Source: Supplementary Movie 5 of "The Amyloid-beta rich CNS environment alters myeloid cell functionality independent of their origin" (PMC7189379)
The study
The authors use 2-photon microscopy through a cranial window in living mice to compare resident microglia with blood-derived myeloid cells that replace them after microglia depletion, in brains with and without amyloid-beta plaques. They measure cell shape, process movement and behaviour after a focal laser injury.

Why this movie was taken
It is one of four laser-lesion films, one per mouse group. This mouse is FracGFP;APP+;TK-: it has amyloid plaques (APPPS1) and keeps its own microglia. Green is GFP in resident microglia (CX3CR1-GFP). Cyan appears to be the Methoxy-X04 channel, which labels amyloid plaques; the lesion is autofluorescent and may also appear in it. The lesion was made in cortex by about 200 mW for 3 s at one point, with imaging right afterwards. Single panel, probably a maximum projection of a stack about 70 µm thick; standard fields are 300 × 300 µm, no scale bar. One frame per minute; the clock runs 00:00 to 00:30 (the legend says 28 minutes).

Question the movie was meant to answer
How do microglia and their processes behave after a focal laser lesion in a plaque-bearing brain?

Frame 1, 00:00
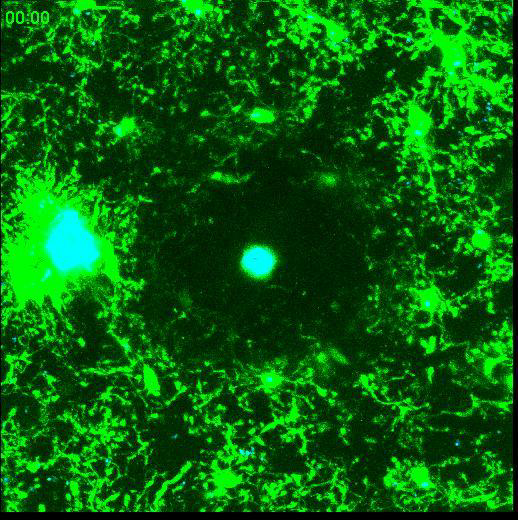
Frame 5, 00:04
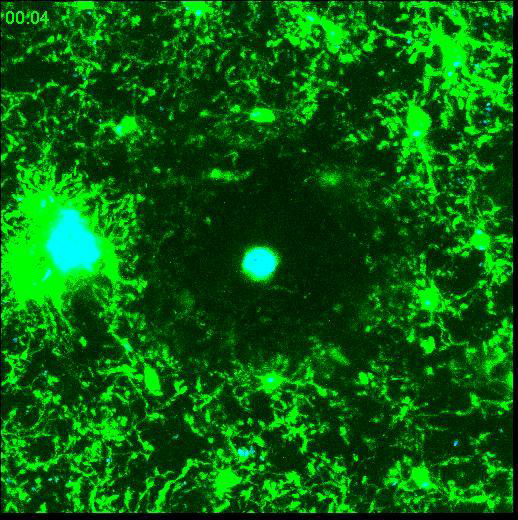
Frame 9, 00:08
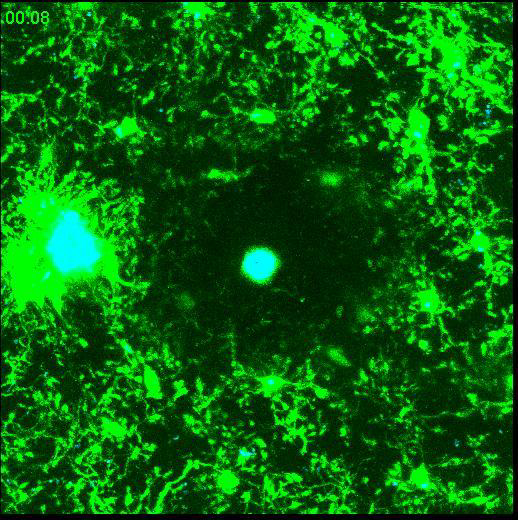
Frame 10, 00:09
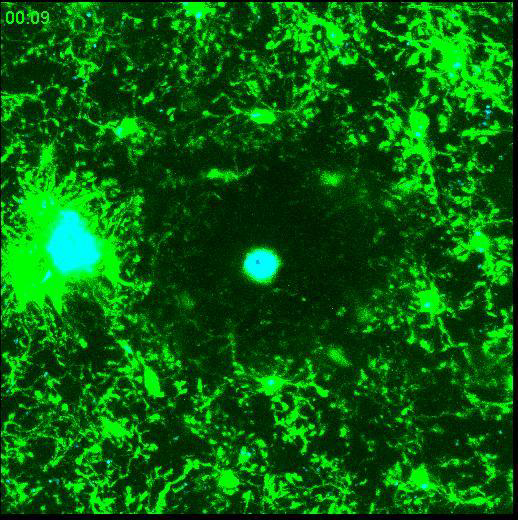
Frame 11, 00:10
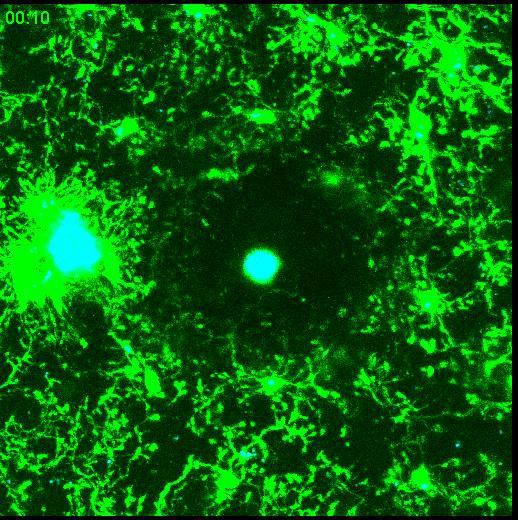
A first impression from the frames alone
The microglia-poor zone is nearly circular and centred on the burn from the first frame, and its outline becomes sharper rather than dissolving evenly. Frames: at 00:00 the zone with almost no GFP is roughly round, about 60-70 µm in radius if the field is 300 µm, and the burn lies near its middle. It holds no bright soma, only dim bodies at its rim. From about 00:11 to 00:20 the inner boundary looks more sharply circular as fine GFP gathers along it. Established: microglia normally tile cortex, so an empty area this wide across a deep projection is unusual. Inference: the centring suggests that the burn itself silenced, bleached or damaged a sphere of microglia. The late and incomplete infilling could then reflect loss of the first responders rather than poor chemotaxis in amyloid-bearing cortex. This would change how the movie is compared with plaque-free films. A lesion site deliberately chosen in an empty gap is the main alternative.

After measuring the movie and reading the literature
Microglia-poor hole around a laser burn
In this movie, and in the one plaque-free microglia movie, the first frame already shows a wide area with almost no labelled microglia around the laser burn; whether the burn made it is untested, because no picture from before the burn exists.

What cannot be tested comes first: there is no pre-burn stack, death marker or repeat lesion, so the cause of the empty area is inference.

Microglia normally tile cortex, so a wide area without them needs explaining. Here the area is present at frame 1. Green is near background out to about 40 µm and reaches half its outer level at about 66 µm (300 µm field). Inner rings are emptiest within 2 µm of the burn, but the patch as a whole is 9-15 µm off-centre. Only 4 of 300 random centres gave a radius of 60 µm or more.

The shape claim is only partly right. The outline starts irregular (52-96 µm by octant), becomes rounder by 12-18 minutes and then less so. Sharpening is a trend within error, and the edge moves inward to 57 µm. Interior green rises from 41 to 60 while far green barely changes. An inward-moving ring is a known response to laser damage.

Did the burn make the hole? Of the four lesion movies, the 2 of 2 with GFP microglia show it, with similar starting radius (65.9 and 69.5 µm) and contrast. The 2 of 2 with peripheral cells do not show a comparable one, and both have emptier places elsewhere. Movie 3's hole is also irregular, with octants from 25.5 to 76.5 µm. Dim bodies near the burn brighten relative to distant ones here (1.22 against 0.88, p = 0.0025) but not significantly in Movie 3 (p = 0.14). I give damage or very fast withdrawal 55%, an aimed gap 33%, and shadow or bleaching 12%.

The reader's stronger inference was that the hole, rather than poor chemotaxis, explains slow filling near amyloid. The only pair available does not support that: from matched holes the plaque-free front reaches 41.7 µm, this one 56.7 µm. It is one lesion per genotype, and Movie 3 has decoding and brightness faults, so nothing about genotypes follows.

Fig. 4a,c shows the halo, but the passages read do not mention or quantify it. The nearest opened paper, PMC6513965, measured the area inside the ring and saw early repulsion at some sites. What is left as new is small: a wide starting hole matched in two movies. Scale is uncertain by 1.6 times.

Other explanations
1. Burn aimed at an existing gap, about 33%. For: no pre-burn image; irregular start; 0 of 2 PDMC movies show a comparable hole; rare random centres do reach 60-69 µm. Against: 2 of 2 GFP holes have similar size and contrast.
2. Fast process withdrawal before frame 1, about 15% (inside the burn-caused 55%). For: PMC6513965 reports initial repulsion at some sites. Against: rings show no continuing retreat after frame 1, apart from a small dip north and east.
3. Optical shadow from burn/bubble, or photobleaching, about 12%. For: green floor lower inside (5th percentile 29-31, about 37 far); rim bodies brighten here. Against: absence of out-of-focus GFP lowers the floor too; fine detail persists inside; a focused two-photon spot should not bleach so wide a cylinder through the stack (inference). Blue could not test this: its floor is zero.
4. Drift or display scaling as the cause of the hole: rejected; it persists in registered data.

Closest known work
Nearest: PMC6513965 (opened). CX3CR1-GFP, about 150-200 mW ablation; processes form a ring advancing on the burn; some sites show initial repulsion; the area enclosed by the ring is measured and correlates negatively with velocity. Same: ring, cleared area, its use as a variable. Left as new: only a wide hole already present at frame 1 with similar size in one plaque-bearing and one plaque-free movie.
PMC3620049 (opened): impaired lesion-directed process movement in APPPS1, 50 mW for 300 ms in vivo; no initial hole discussed in the passages read.
PMC13476746 (opened): 180 mW lesions with pre-lesion imaging; lesion diameter compared between groups; migration over 72 h, no amyloid.
PMC4424843 (opened): mild laser injury, 10-15 µm sphere; microglial calcium, no amyloid.

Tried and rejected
Blue-channel shadow test: floor clipped to zero. Bright-soma brightness: clipped. Sharpening: sector intervals overlap. Rim-body brightening: significant here, not in Movie 3. Continuing retreat: not seen in ring means. Movies 1 and 2 as unlesioned controls: rotating 3D renderings, unsuitable. Soma width did not settle the scale. Searches for a described dark zone found nothing closer.

